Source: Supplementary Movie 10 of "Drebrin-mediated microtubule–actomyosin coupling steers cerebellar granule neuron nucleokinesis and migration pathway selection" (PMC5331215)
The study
The authors ask how the microtubule and actomyosin cytoskeletons work together when cerebellar granule neurons migrate, using drebrin, a protein that links actin filaments and microtubules, as the entry point. They silence drebrin or block its binding to microtubule plus ends and film the neurons.

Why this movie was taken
It is the control for the drebrin silencing experiment. Granule neurons purified from postnatal day 7 mouse cerebellum were nucleofected with a control shRNA against luciferase and filmed live in culture, to be compared with neurons given drebrin shRNA. Centrin2-Venus (green) marks the centrosome as a bright spot and also labels the cytoplasm; H2B-mCherry (red) marks the nucleus. Single panel. The printed clock (hours:min:sec) runs from 00:00:00 to 01:29:54 over 46 frames, so about 2 min apart. Scale bar 10 µm.

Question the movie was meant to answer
In control neurons, how do the nucleus and the centrosome move over time, relative to each other and to the cell's processes, and what shape do the cells have?

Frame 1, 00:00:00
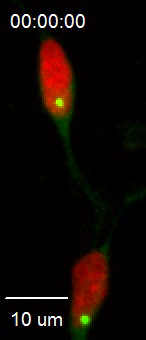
These are two migrating cerebellar granule neurons, each a nucleus in a thin sleeve of cytoplasm drawn out into slender processes. In granule neurons generally, migration is saltatory. The centrosome tends to advance into the proximal leading process, and the nucleus then follows in a step called nucleokinesis. Microtubules and dynein link the two, while actomyosin contractility, concentrated in the leading process, supplies force. Drebrin, which binds actin filaments and microtubule plus-end proteins, could coordinate these systems. The luciferase shRNA leaves drebrin in place, so this movie should give the baseline for nucleus and centrosome movement.

Both neurons start elongated and polarized. H2B-mCherry shows the upper nucleus as an oval about 12 µm long and 5 µm wide, stretched along the cell axis. Its single Centrin2-Venus spot lies near the nuclear end facing a tapering process at least 15 µm long, which makes that process the probable leading one. The spot overlaps the nucleus in projection, so the centrosome probably sits above or below it and has not yet moved ahead. The lower neuron's centrosome also lies at the far end of its nucleus, beside a cytoplasm-filled process, while a thinner process leaves the opposite end. Both cells therefore seem set to travel the same way, but one frame cannot show movement.

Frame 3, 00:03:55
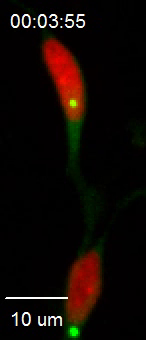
The lower neuron has begun the first half of a migration step: its centrosome has left the nucleus and entered the process ahead. The Centrin2-Venus spot reaches the front edge of the nucleus by about 2 min and clears it by 4 min, advancing about 2 µm along the cell axis. The nucleus shifts sideways about 1 µm but hardly advances. This supports the predicted direction, and dynein pulling on microtubules anchored ahead or actomyosin flow in the process could be moving the centrosome.

The upper neuron's centrosome has not advanced and still overlaps the nucleus. However, the nucleus narrows and curves, with its front half swinging about 2 µm sideways and its tip edging forward by less than 1 µm, while its rear stays in place. The adjoining process straightens and widens with cytoplasm. It is probably being prepared to receive the nucleus, with tension along it realigning the front of the cell, although whole-cell bending could contribute.

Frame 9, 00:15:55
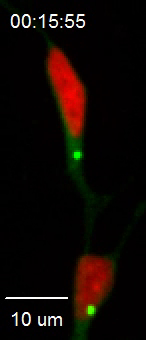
The upper neuron has now made its centrosome-first move, and its nucleus is starting to follow. Until about 8 min the centrosome stays over the nucleus. It then slides along the nuclear flank to the front by 12 min and jumps about 6 µm into the leading process within the next 2 min. The nuclear front then advances about 1 µm and the centrosome slips back slightly, cutting the gap from about 4.5 to 3 µm. The nucleus tapers toward a cytoplasm-filled swelling around the centrosome. The abrupt jump suggests a sudden release or a pull on the microtubules, probably by dynein or actomyosin flow, which this movie cannot separate.

The lower neuron shows that a centrosome advance does not guarantee a step, correcting my earlier reading: its nucleus moves forward 1–2 µm, then slips back, while the centrosome retreats over it, with a brief forward excursion near 14 min. The shorter, broader nucleus suggests reduced axial tension.

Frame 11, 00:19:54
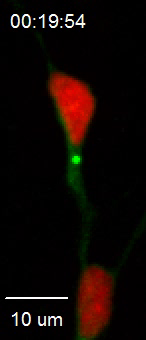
The upper neuron is now bringing up the rear of its nucleus, which compacts against the narrow entrance to the leading process. The nuclear rear advances about 4 µm but the front only about 1.3 µm, so the nucleus shortens from roughly 14 to 11 µm and broadens from about 4.4 to 6 µm into a wedge. Rear actomyosin contraction or elastic recoil after rear adhesions release could do this; myosin is not labelled. The centrosome moves about 3 µm ahead, then slips back about 2 µm while the nuclear front stalls, so the two are not rigidly locked together. A short side branch on the leading process also retracts.

The lower neuron renews its step: its centrosome crosses to the nuclear front by 18 min and leaves the field by 20 min, while its nucleus advances and lengthens, so the earlier failure was a pause. Both cells and the process between them shift about 1.5–2 µm together in the first 2 min, so about half of the nuclear rear's advance may be drift or mechanical coupling, but the shortening, the broadening and the centrosome's reversal are real.

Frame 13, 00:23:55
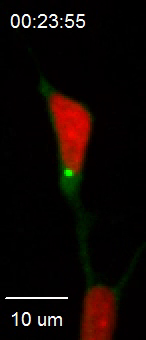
The upper neuron is now completing nucleokinesis: its nucleus moves into the leading process and catches the centrosome. In the first 2 min the centrosome barely advances while the nuclear front moves about 1.5 µm, its tip widening and blunting. Both then move forward, closing the gap from about 2.5 µm until they touch or overlap. The front gains about 4.5 µm overall and the rear about 3.4 µm, so the nucleus lengthens slightly. This front-first advance fits pulling from ahead, probably through microtubules or actomyosin, though a rear push remains possible.

A cytoplasmic swelling appears behind the nucleus, near where its rear had been, suggesting that the nucleus moves faster than the trailing cytoplasm retracts.

The lower neuron's nuclear rear also advances about 3.2 µm, nearly as far as the upper nuclear rear. Only the upper front clearly outruns it, by about 1.3 µm, so much of the absolute movement could be shared, whether by drift or because the cells are mechanically coupled. The kink in the intervening process moves much less, which argues against drift of the whole field, and the closing gap to the centrosome and the lengthening nucleus do not depend on it. The lower centrosome remains out of view.

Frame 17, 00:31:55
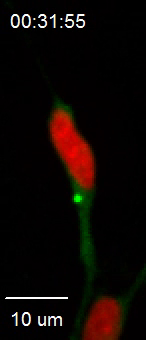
The upper neuron resets its centrosome and starts another step, so the catch-up at 24 min was not the end of nuclear advance. Its nucleus first slips back less than 1 µm. By 28 min the centrosome overlaps the nuclear tip, and by 30 min it sits along the flank, about 1.5 µm behind the front. Over those same 2 min the whole nucleus advances about 2 µm, against about 0.4 µm for the lower nucleus, so shared drift cannot explain it. A centrosome ahead is therefore not needed at every moment: perinuclear microtubule motors or actomyosin could move the nucleus directly. The centrosome then leaps about 4 µm, ending about 1.5 µm ahead, while the nuclear front gains only about 0.5 µm.

The nucleus changes from a wedge to a slender, bent rod with a slight waist, probably under lateral confinement or tension, as cytoplasm fills the straightening leading process.

The lower nucleus tilts and advances about 2 µm, exposing a process running beside it, probably the upper neuron's leading process continuing past.

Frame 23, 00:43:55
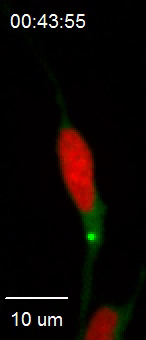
The upper neuron aborts one centrosome advance, then launches a stronger one, so the leap at 32 min did not yet start the productive step I suggested. The centrosome first slips back about 1.5 µm to the nuclear tip while the nucleus barely moves, and both stay close together through 40 min, shifting forward about 1.5 µm and partly back. The centrosome then moves about 4 µm ahead, and a further 3 µm by 44 min. The nuclear front follows by about 2.5 µm, widening the gap to about 4 µm. The nuclear rear catches up mainly in the last 2 min.

A cytoplasmic swelling appears ahead of the nucleus by 34 min, before the centrosome enters it, so the leading process seems to be remodelled first. Actomyosin and microtubules probably reorganize there. The nucleus passes from a bent rod through a wedge to a smoother spindle, as the cytoplasmic cap behind it shrinks.

The lower nucleus advances only about 1.5 µm, so shared drift cannot explain the centrosome's advance.

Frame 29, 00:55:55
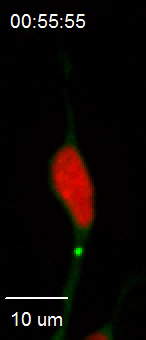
The upper neuron has lost and then rebuilt its centrosome lead, while its nucleus advanced only about 2.5 µm, so the strong launch at 44 min also gave only a partial step. Nucleus and centrosome first move forward together by about 1.4 µm. The centrosome then slips back about 3 µm to the nuclear tip by 50 min, closing the gap mainly by its own retreat. From there it advances about 4 µm, restoring a lead of about 4 µm, while the nucleus mostly stalls and rocks slightly.

The leading process bends as the centrosome retreats, and is nearly straight again by 52 min, when the centrosome has regained only about 1 µm. Most of the centrosome's return therefore follows the straightening, suggesting that slackening and renewed tension, probably from actomyosin, help set centrosome position. The neighbouring neuron advances nearly 3 µm between 48 and 52 min beside this process, however, so it may have pulled or freed it. Changing microtubule anchorage or dynein pull could also contribute.

The nucleus is briefly indented beside flank cytoplasm, then becomes a rod, and ends with a broad rear and narrow front, probably confined by the process entrance. The lower nucleus advances about 4 µm, mostly while the upper one stalls, which argues against shared drift.

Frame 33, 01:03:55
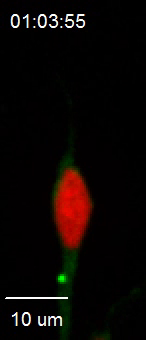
The upper neuron now converts its rebuilt centrosome lead into steady nuclear travel. Its nucleus advances about 3.5 µm as a whole, front and rear together. At first the centrosome holds still while the nuclear front closes the gap from about 4 to 3.4 µm. After 01:00 the centrosome accelerates to about 1 µm/min, outpaces the still-moving nucleus and reopens the gap to nearly 5 µm. A new centrosome advance thus begins before the nucleus stops, so the two phases overlap rather than strictly alternate. Dynein pull or actomyosin flow in the leading process could drive this.

The nucleus loses its tilt and becomes a symmetric spindle, briefly broadening to about 6 µm, as the leading process straightens in line with it, probably by redistributed tension. Cytoplasm accumulates behind it, while the trailing process thins to a barely visible thread. A swelling on that thread stays within about 1 µm of its place until 01:00. By 01:02 it has faded to a weak spot nearby, and a second bead lies about 6 µm closer to the cell, which could be cytoplasm redistributing along the thread. Abrupt retraction after adhesions release would be the alternative, but the spot left behind makes it less likely.

The lower nucleus has almost left view, so it no longer provides a useful drift reference.

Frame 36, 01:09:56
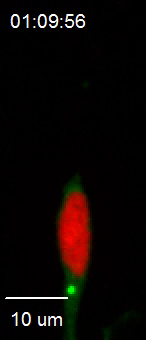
The upper neuron now turns its centrosome lead into a fast nuclear advance, after a brief pause that interrupts its steady travel. Until 01:05 the nucleus barely moves while the centrosome edges ahead. Nucleus and centrosome then advance together by about 1.6 µm, holding a lead of about 5.5 µm, the longest so far. In the last 2 min the nucleus speeds up to about 1.3 µm/min as the centrosome stops or slips back slightly, cutting the gap to about 2.4 µm. This fits a nucleus drawn along microtubules toward a temporarily held centrosome, probably by dynein, though rear actomyosin contraction could produce it too.

The nucleus passes from a spindle through a broad-rear teardrop to a slimmer ellipse as its whole length enters the leading process, and its rear keeps pace with its front. A cytoplasmic cap gathers behind it. The trailing process fades from a faint thread to below detection, leaving only a distant spot behind the cell. It has probably drained its cytoplasm or been stretched thin; the label cannot tell this from full retraction.

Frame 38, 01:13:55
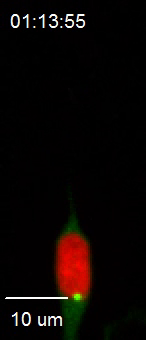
The upper neuron now finishes the catch-up by bringing its nuclear rear forward, and the nucleus then makes its fastest advance so far with the centrosome against its tip. In the first 2 min the nuclear rear advances about 3 µm but the front only about 1 µm, while the centrosome slips back about 1.4 µm. The gap therefore closes more by centrosome retreat than by frontal advance, so the centrosome is not a fixed anchor that the nucleus is reeled toward. Rear actomyosin contraction or elastic recoil fits this phase better than frontal pulling alone. The nucleus then advances about 3.2 µm in 2 min, its rear moving farther than its front, and the centrosome about 2.6 µm, crossing the nuclear tip sideways. Rapid nuclear travel therefore does not need a centrosome lead here; close perinuclear microtubule coupling or a push from the rear could supply it.

The nucleus shortens from about 13.5 to 11 µm and becomes a blunt, slightly broader capsule, with cytoplasm widening the process just ahead. The cap behind it is drawn into a thin tail whose visible end advances far less than the nucleus, suggesting a lasting rear attachment. The faint neighbouring process barely shifts, arguing against drift.

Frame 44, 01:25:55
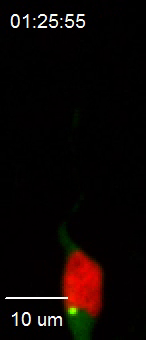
The upper neuron pauses for about 10 min, then resumes with nucleus and centrosome moving together. Until 01:24 its nuclear rear advances less than 1 µm while the front repeatedly extends and retracts, and the centrosome hovers at the tip without gaining a lead. In the last 2 min the nucleus advances a little over 2 µm and the centrosome about 3.5 µm, crossing toward the other side of the nuclear front. Close coupling again seems enough for movement without a long centrosome lead.

The nucleus is not passive in the pause: it tilts, shortens to about 9 µm by 01:22 and broadens to about 7 µm, then lengthens again. Its front turns concave from about 01:18, and by 01:24 carries a notch well over 1 µm deep with the centrosome at its apex and cytoplasm filling it. By 01:26 the notch is shallower, but it persists even though the centrosome now lies on the lobe beside it. Perinuclear microtubules or actomyosin may have pressed the centrosome into the nucleus, but the cytoplasm at the mouth of the leading process can hold an indentation without it.

The tail bends and its base thickens into a cytoplasmic hook, probably as rear tension slackens. A faint trailing process now shows over 20 µm behind the nucleus, supporting persistence rather than complete retraction.

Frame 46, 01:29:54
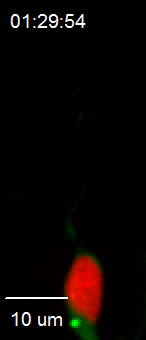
The upper neuron returns to a small centrosome-first step, qualifying my last note that close coupling alone was enough for renewed movement. In the first 2 min the centrosome advances about 1 µm and sweeps about 1.5 µm sideways, clearing the nuclear front while the nucleus stays put. Then both advance about 1 µm, the centrosome swinging back sideways. Its reversing path suggests shifting microtubule pulls, probably from dynein, though bending of the leading process could also carry it.

The notch flattens by 01:28, just as the centrosome sweeps back in front of it but now about 1 µm clear of the nuclear edge. Its filling tracks the release of the nuclear front rather than the centrosome's sideways position, so the centrosome by itself is unlikely to have kept it indented. The nucleus narrows slightly into a smoother oval with an oblique front.

The rear hook persists until the nucleus moves, then thins and dims, with a gap in visible cytoplasm at its base. The tail probably drains into the soma or stretches; scission is not established.

This control movie ends with centrosome and nucleus moving in loosely coupled, reversible steps, the centrosome often but not always leading.

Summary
A migrating granule neuron moves its nucleus through a cytoplasm-filled leading process, with the centrosome loosely coupled to it. Other work assigns the force to dynein on microtubules and actomyosin in the leading process (PMC4289176), and to dynein and kinesin-1 held at the nuclear envelope by Nesprin-2 (PMC11310688); none is labelled here. The upper neuron's nucleus advanced about 33 µm in 90 min, roughly 22 µm/h, never slipping back more than about 1 µm in a step. Its centrosome first left the nucleus at 12–14 min, and the nucleus caught up by 24 min. The centrosome regained leads of about 4 µm at 44 and 56 min, lost the lead near 50 min by slipping back, and reached its longest lead, about 5.5 µm, at 68 min. The nucleus then drew closer, brought up its rear by 72 min, and made its fastest advance, about 3.2 µm in 2 min, with the centrosome at its tip. It paused until about 84 min before moving again. The lower neuron made a failed centrosome advance, then renewed its step, and its nucleus left the field around 64 min. Both cells advanced almost equally at 16–24 min, so some of that movement may be shared drift or coupling; relative movements and shape changes are not explained by it.

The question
The movie answers this partly. In the upper control neuron, nucleus and centrosome both move toward the leading process, by about 33 and 35 µm. The centrosome lies over the nucleus at 00:00:00, leads by about 2.5 µm at 00:19:54, 4 µm at 00:43:55 and 2.4 µm at 01:09:56, and lies at the nuclear front, slightly to one side, at 01:29:54. It is clearly ahead of the nuclear front in about half of the frames. It is also the less steady of the two, with ten backward steps of over 0.5 µm, up to 2.2 µm, against four for the nucleus, up to 0.9 µm. The cell is elongated and bipolar, with a broader leading process and a thin trailing one. The nucleus varies between oval, wedge, rod and blunt capsule. Only one cell is followed throughout, and the leading tip is out of view. There is no drebrin-silenced cell here; in the paper's drebrin shRNA movie the filmed nucleus moved only about 10 µm net, with the centrosome held at a concave nuclear flank. In its LacZ control a nucleus moved about 40 µm with the centrosome often beside it, so a long lead is not a fixed mark of control cells. One cell per movie cannot establish drebrin's role.

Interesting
First, the nucleus advanced about 2 µm at 28–30 min with the centrosome along its flank, and about 3.2 µm at 72–74 min with the centrosome at its tip. Motors at the nuclear envelope or rear contraction may therefore move it without a centrosome lead. In other granule cell cultures, blocking dynein or kinesin-1 reduces nuclear movement (PMC11310688). I am fairly sure of the movement, less of the cause, because 2 min sampling could miss a brief lead. Laser ablation of the centrosome, or acute dynein or myosin II inhibition, could test it.

Second, the nuclear front was deeply notched at 01:24 with the centrosome at the apex, yet the notch persisted at 01:26 with the centrosome beside it, and flattened by 01:28. Cytoplasm at the process mouth, perinuclear microtubules or actomyosin could indent it. I am moderately unsure, because overlying cytoplasm could mimic a notch. Three-dimensional imaging with lamin, microtubule and F-actin labels would help.

Third, the leading process bent as the centrosome retreated by 50 min and straightened before most of its return, suggesting that process tension helps position it. This is a correlation in one cell, and the neighbouring neuron advanced at the same time. Severing the process by laser while tracking recoil and the centrosome could test it.

